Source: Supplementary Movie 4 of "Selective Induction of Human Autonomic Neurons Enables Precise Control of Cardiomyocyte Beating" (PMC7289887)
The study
The authors turn human pluripotent stem cells into autonomic progenitors by stepwise chemical treatment, then vary cell density and neurotrophic factors to steer them towards sympathetic-like or parasympathetic-like neurons, and test the properties of each.

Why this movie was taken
It is a drug test on cultures made by the sympathetic method (high cell density, no BDNF or CNTF); a companion movie shows parasympathetic-like cultures. The cultures received 100 µM 6-hydroxydopamine (6-OHDA), described as a neurotoxin specific for catecholaminergic cells; the methods give a 1 h treatment followed by fresh medium. Green is GFP driven by the human Synapsin-1 promoter from a lentiviral vector, used to make neurons visible. One fluorescence panel, imaged every 5 min for approximately 20 h according to the caption; no clock or scale bar is visible in the frames supplied. The exact stem cell line, and whether the first frame is during or after the 1 h treatment, are not stated.

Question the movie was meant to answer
Do the GFP-labelled cell bodies and neurites change after 6-OHDA treatment, and if so how, where and when?

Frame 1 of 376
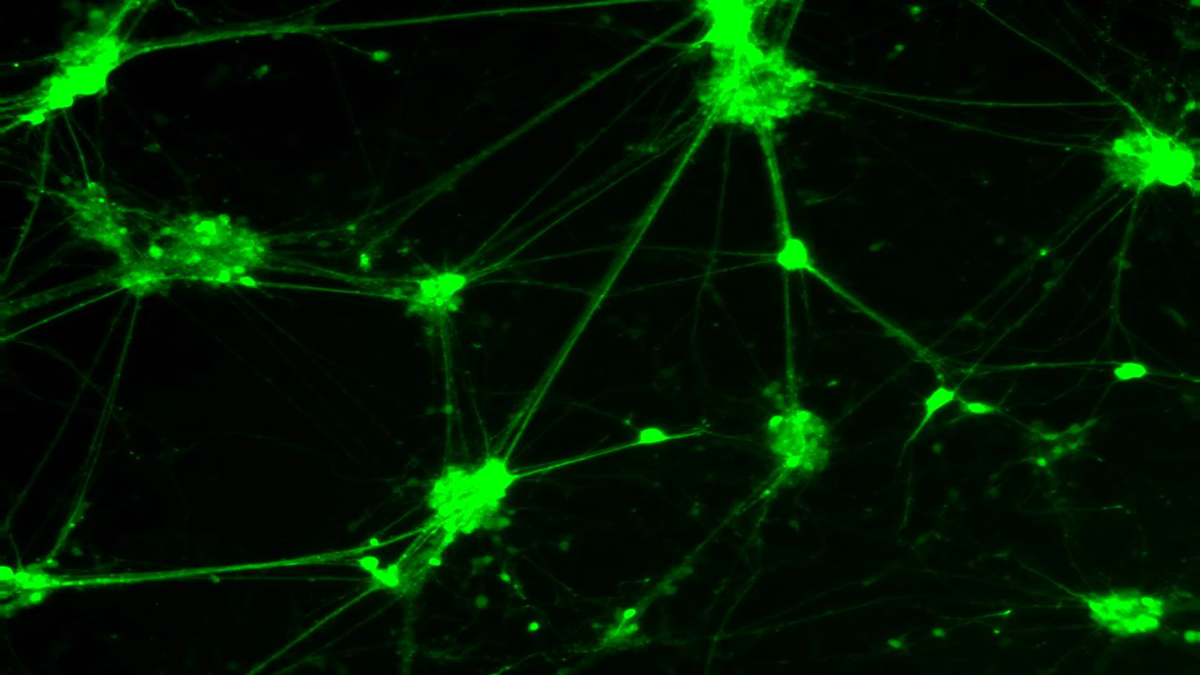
These human stem cell-derived neurons have gathered into ganglion-like clusters and wired them together with bundled neurites. The GFP, driven by the Synapsin-1 promoter, fills somata and processes; it marks neurons in general, so it cannot show which cells are catecholaminergic, and unlabelled cells may lie between them. Sympathetic neurons normally recapture noradrenaline through the transporter NET. 6-OHDA exploits that route: in other catecholaminergic cells it is taken up, oxidises to quinones and reactive oxygen species, and impairs mitochondria. Neurites, with their large surface and long supply lines, could fail before somata. The experiment asks whether these neurons are vulnerable in this way.

At this point the network is largely intact. Thick fascicles run straight and unbroken between clusters, which suggests they are under tension and anchored at both ends, and a few single somata sit along or at the junctions of these cables. Bright somata still hold soluble GFP, so their membranes are probably sealed. Thinner neurites cross the gaps, many of them faint. Scattered round bodies and short fragments could be debris from ordinary culture loss or early toxicity; since exposure may already have begun, this frame is a starting reference rather than a proven untreated baseline.

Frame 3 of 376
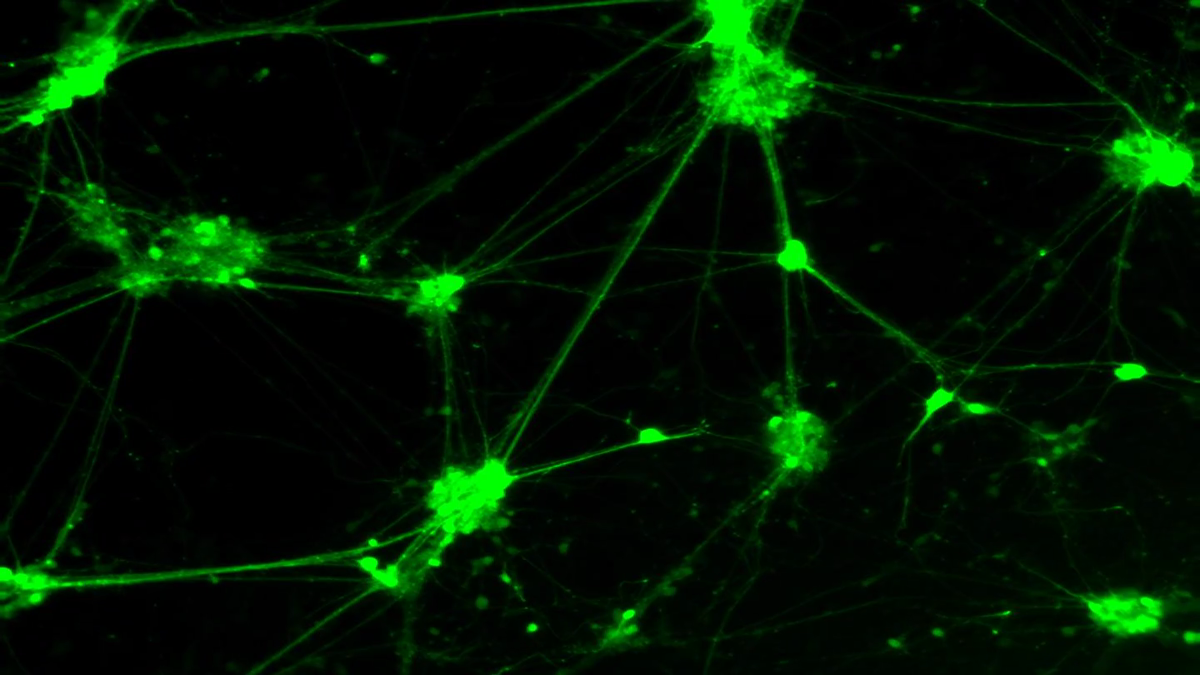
The neurons hold their structure over this short interval, a single five-minute step. The same somata stay bright and in place, the fascicles between clusters remain straight and continuous, and even the faint neurites below the loose left-hand cluster can still be followed. The small differences in thin processes there are no more than slight movement or focus.

This argues against immediate membrane rupture, which would let soluble GFP escape within minutes, and against sudden loss of adhesion or tension, which would make the cables slacken or recoil. It does not show that the neurons are resistant. In midbrain cultures, 6-OHDA depolarises axonal mitochondria and halves their movement within about 30 minutes, while axonal tubulin stays continuous for about 6 hours; because 6-OHDA also oxidises outside cells, non-dopaminergic axons are hit too, without need of transporter uptake (PMC4016665). Any such early injury would be invisible here, because GFP reports neuronal shape and retained cytoplasm rather than redox state or mitochondrial function.

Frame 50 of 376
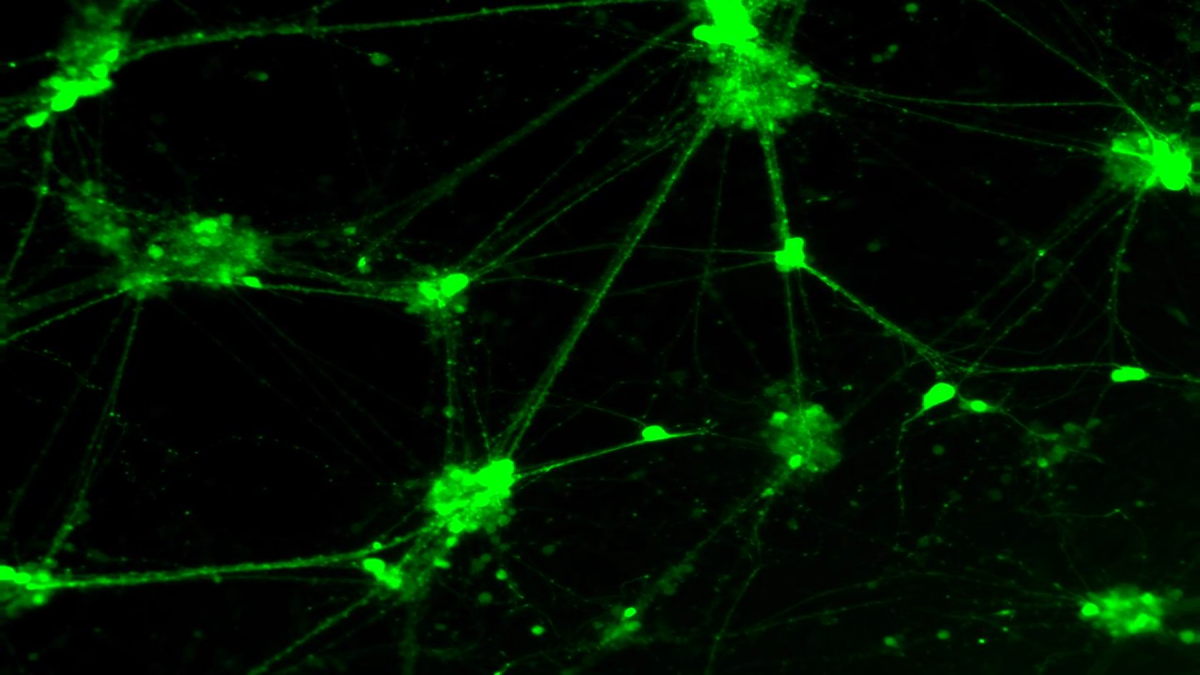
The neurons are now showing injury in their neurites while the network still holds. Over 2.6 hours, smooth neurites gradually become beaded, with the first beads appearing within the opening hour, most clearly along the cables leaving the bright junction soma. Beading can form when cargo stalls, failing ATP supply and calcium entry cause local swelling, or microtubules break down. In 6-OHDA-treated midbrain axons, transport and mitochondria fail within about 30 minutes but tubulin stays continuous for about 6 hours (PMC4016665), so stalled cargo and energy failure are probably better candidates than microtubule breakdown this early. GFP cannot separate them.

Somata respond too. The neuron below the right-hand junction loses its tapered outline and rounds into an oval as its downward process thins and dims, probably through cytoskeletal contraction or weaker adhesion. Several clusters look looser, with rounded cells standing out, especially at upper left and lower right.

The main cables remain straight and connected, and many somata retain GFP, so this is neither axon severing nor widespread lysis. Beading across many cables makes a focus shift unlikely as the sole cause. Parasympathetic-like cultures given the same dose and imaged at the same interval keep smooth neurites over these hours, so phototoxicity or medium-change stress alone is a weaker explanation, though this is one field of a different culture.

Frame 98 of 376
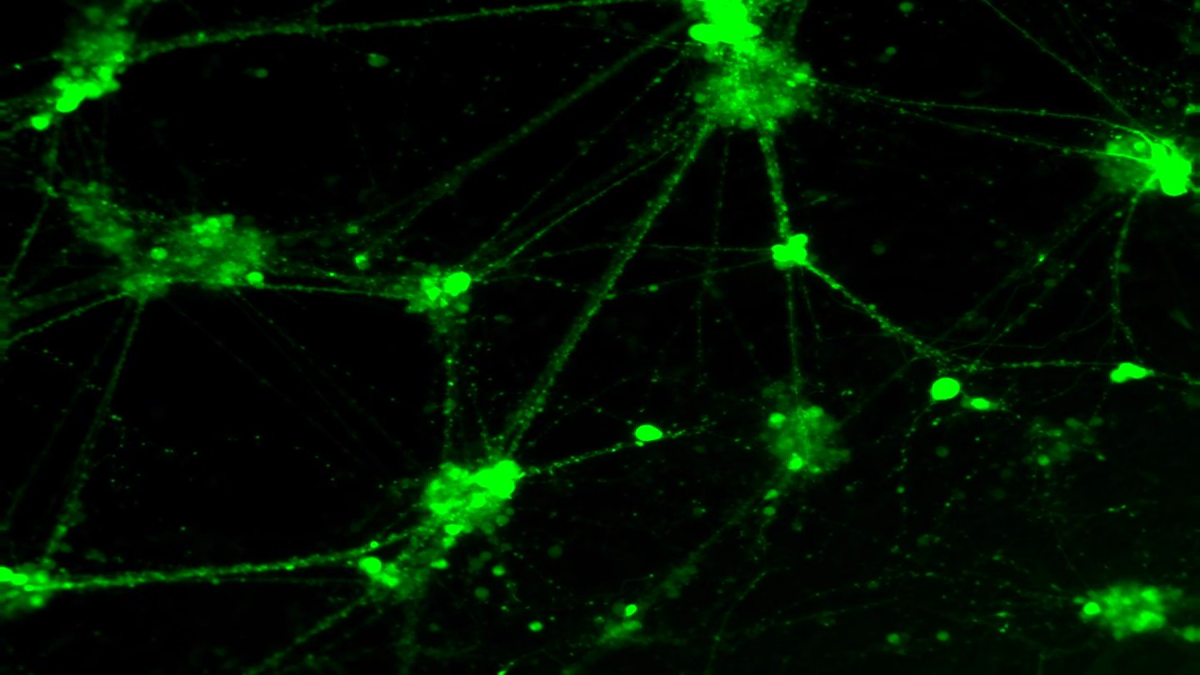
The injury is deepening from beading towards fragmentation, while most bright somata still retain GFP. Over another 2.7 hours, thin neurites in the lower right become rows of dots along their former paths, so they are breaking down in place rather than retracting. Calcium-activated proteases cutting a weakened cytoskeleton would probably do this, although very thin threads may still join the dots below detection. Thicker cables become more granular but stay connected, perhaps because many axons share the load or not all are affected.

The soma below the right-hand junction goes from teardrop to nearly round and shifts slightly away from its dotted process, as expected if it has lost that process's pull and adhesion. The lone soma right of the lower-central cluster also becomes a compact oval as its neurites turn beaded. The bright soma at the junction turns lobed, either because it is blebbing or because it is several tightly packed cells rounding apart. These changes build gradually, without sudden lysis. Neurites on these cells are failing before somata lose their contents, but GFP cannot show whether the somata are still viable.

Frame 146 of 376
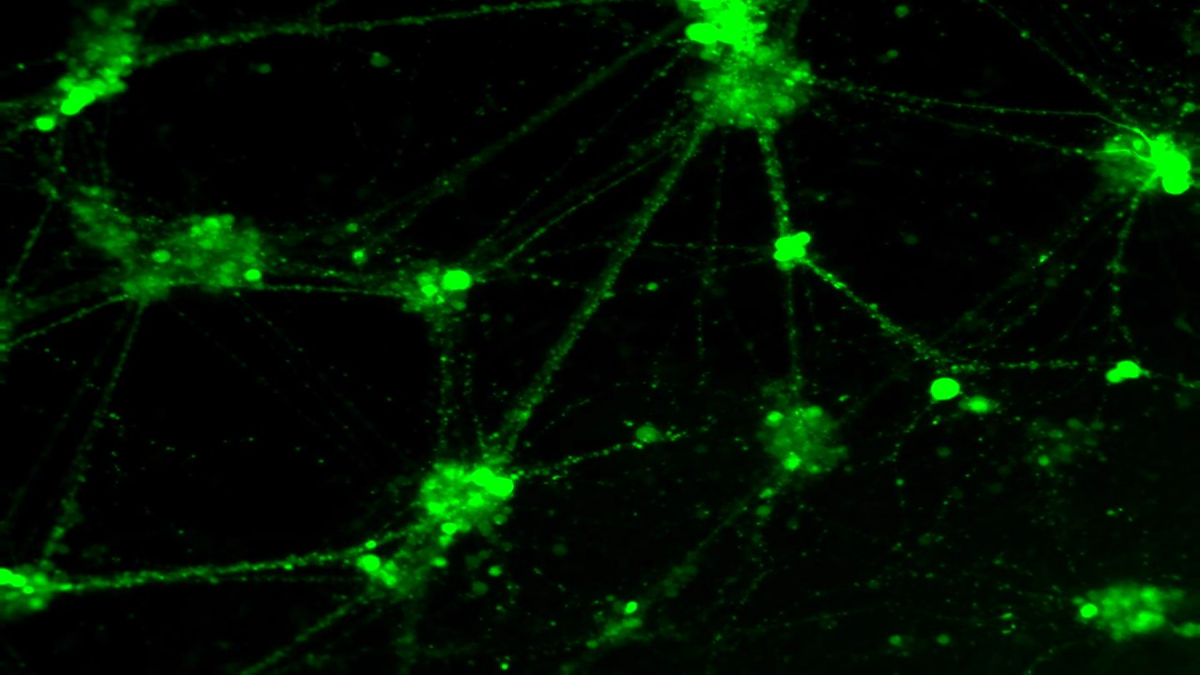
Some neurons now pass from neurite injury to probable death of the cell body. The first bright soma to go lies in the lower-central cluster: about an hour into this 2.7-hour interval, one of its bright group empties within 5 to 10 minutes while its neighbours stay full. About 1.7 hours later the lone oval soma to the right follows. It is still full five minutes before this frame and is now a dim, granular ghost in place. So fast a loss suggests that its membrane ruptured or became leaky, releasing soluble GFP, after hours of failing energy supply or calcium control. Detachment would remove the ghost too, and neighbouring somata remain bright, so focus drift or general bleaching is unlikely. GFP cannot tell primary necrosis from late apoptosis.

Dots along the lone neuron's neurite path outlast the soma, so they are probably already sealed off from it, or belong to other axons. Elsewhere, neurites grow more granular, but the main cables still connect the clusters: death is staggered cell by cell.

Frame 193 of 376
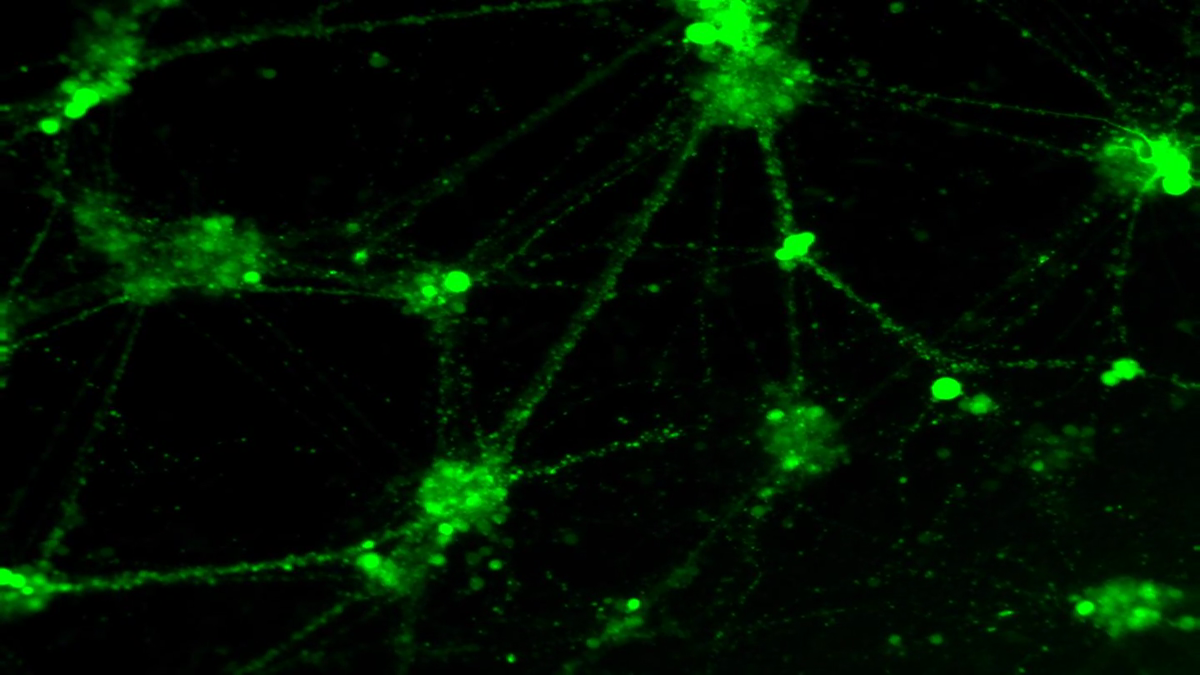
Cell-body death is spreading through the lower-central cluster one neuron at a time. Its two bright somata at the right edge are lost separately: the first within the opening 5 minutes, the second staying full for about 1.3 hours before emptying just as fast, in a single 5-minute step. Each probably crossed its own threshold of energy or calcium failure and leaked its GFP. Only faint granular material marks where the second lay, either its ghost or cells beneath it, so detachment is not excluded. The dimmer cells and attached cables stay in place, so the cluster has not come loose. A soma at the left of the loose left-hand cluster also disappears in one step, about half an hour into the interval, so loss is not confined to one cluster.

The ghost of the lone neuron is gone within 5 minutes, by further leakage or detachment, yet the dots along the neurite path persist for hours. Those fragments therefore do not need that soma to keep their GFP, and are sealed or belong to other cells.

Not every soma changes abruptly. The small spindle-shaped neuron touching the rounded soma below the right-hand junction broadens and dims gradually, as a swelling cell might when its GFP is diluted, although a focus change could look similar. The rounded soma itself and the junction soma remain bright, and the granular main cables still connect. GFP cannot show whether these survivors took up less toxin, resist it better or are simply dying later.

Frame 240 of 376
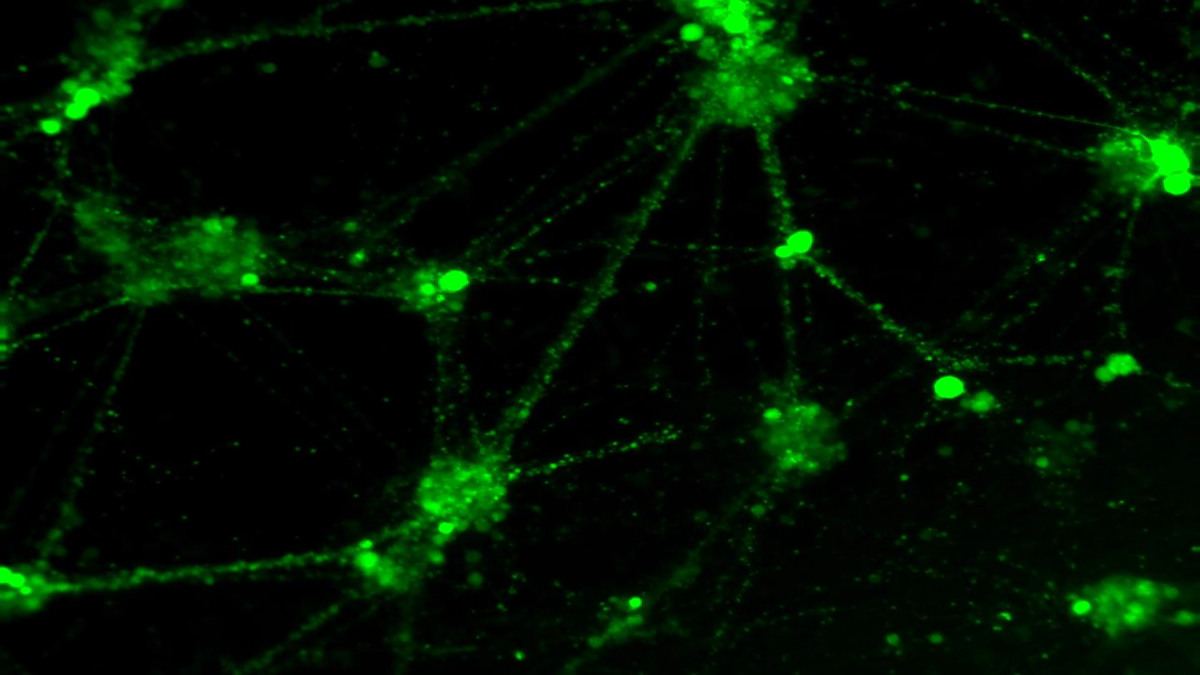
Neurons keep dying singly and at different times, but most of the network changes little over another 2.7 hours. In the upper-central cluster, the bright group of somata on its left loses two parts about 40 minutes apart. The first empties roughly an hour before this frame and the second about 15 minutes before it, each within 5 to 10 minutes, leaving a smaller round body standing apart. Two neurons there have probably leaked their GFP, although abrupt rounding or detachment could look similar.

The small pair of somata below the right-edge cluster behaves differently. Both begin to dim smoothly over these hours, the smaller one faster, and both stay in place. A slow leak, swelling that dilutes GFP or protein breakdown could do this; a sudden wide rupture could not.

In the right-edge cluster, one of the curved neurites draped over the somata breaks up and fades while another persists and the adjacent somata stay bright, again suggesting that processes fail first.

The rounded soma below the right-hand junction still retains its GFP hours after losing its taper, so rounding does not bring prompt lysis. The main cables are granular yet still straight: probably enough material and adhesion remain to hold them, but that does not mean they conduct or transport.

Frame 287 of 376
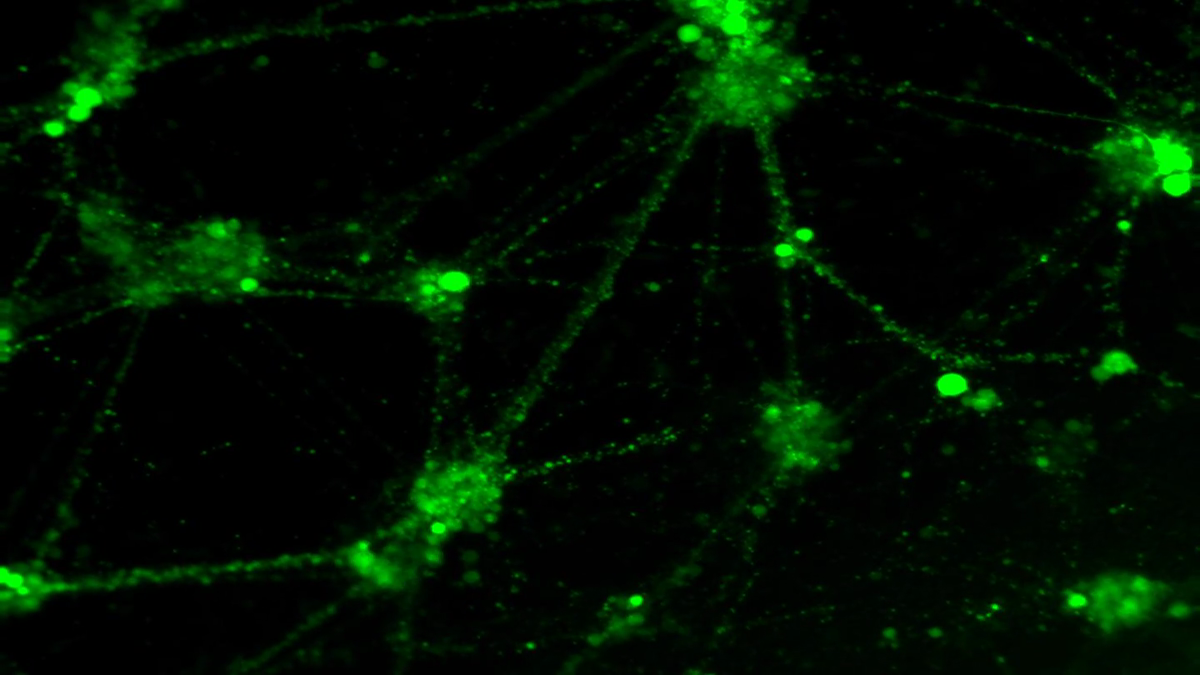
The bright soma at the junction of the cables, one of the longest-lasting survivors, now fails. It keeps its full oval shape for about 1.7 hours of this 2.6-hour interval, then loses its main body in a single 5-minute step. The small round body already beside it persists, and another compact remnant lies at its opposite edge. The neuron has probably lysed or broken apart, with the remnant being a sealed bleb or shrunken piece of soma that kept its GFP; detachment of the main body is also possible. Retained GFP for many hours therefore meant delayed loss in this cell, not proven resistance.

The granular cables through the junction stay straight and in place, so their anchorage does not depend on this soma, and their remaining GFP probably belongs partly to other neurons or sealed fragments.

Below the right-edge cluster, a beaded stretch of neurite kinks and gathers into one bright round body within about half an hour, then begins to enlarge. The neurite is probably collapsing locally into a swelling that still holds cytoplasm, rather than a loose fragment drifting in. The rounded soma below the right-hand junction remains full, and most clusters change little, so death remains staggered.

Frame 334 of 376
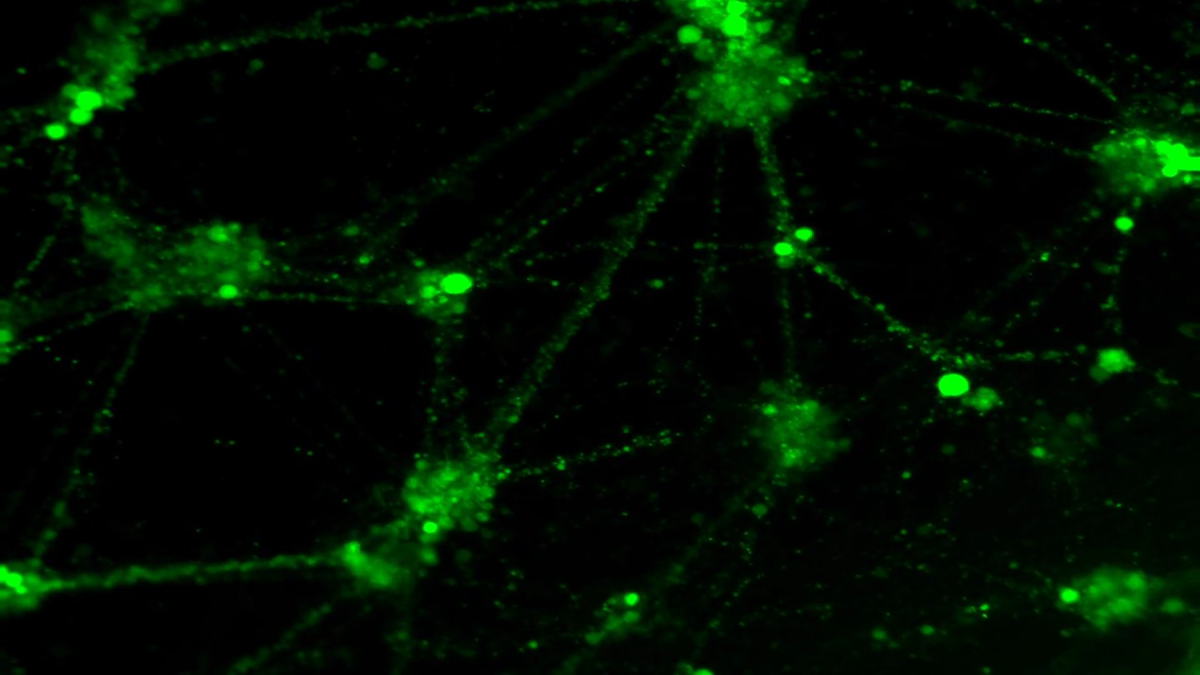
The right-edge cluster now loses a cell body too, hours after the neurites draped over it began to fade. Its large round soma stays full and bright for more than two hours, then collapses to a faint ghost within 5 minutes and is gone within 10, leaving a small bright remnant beside its old position. The brief ghost favours leakage of GFP through a failed membrane over detachment of an intact cell. The adjoining bright mass survives this moment, but over the interval it resolves more slowly into separate rounded bodies, by rounding of packed cells or blebbing. One of the last smooth neurites entering this cluster becomes dotted early on, well before the soma goes. That again fits processes failing first, but GFP cannot show whether it belonged to the lost soma.

The round swelling on the neurite below this cluster stays in place and its signal roughly doubles, so it is sealed and probably still gathering cytoplasm from the collapsing neurite. The two remnants at the cable junction also persist, as sealed pieces would. The rounded soma below the right-hand junction still retains its GFP, and granular cables still link most clusters, so loss remains staggered and incomplete.

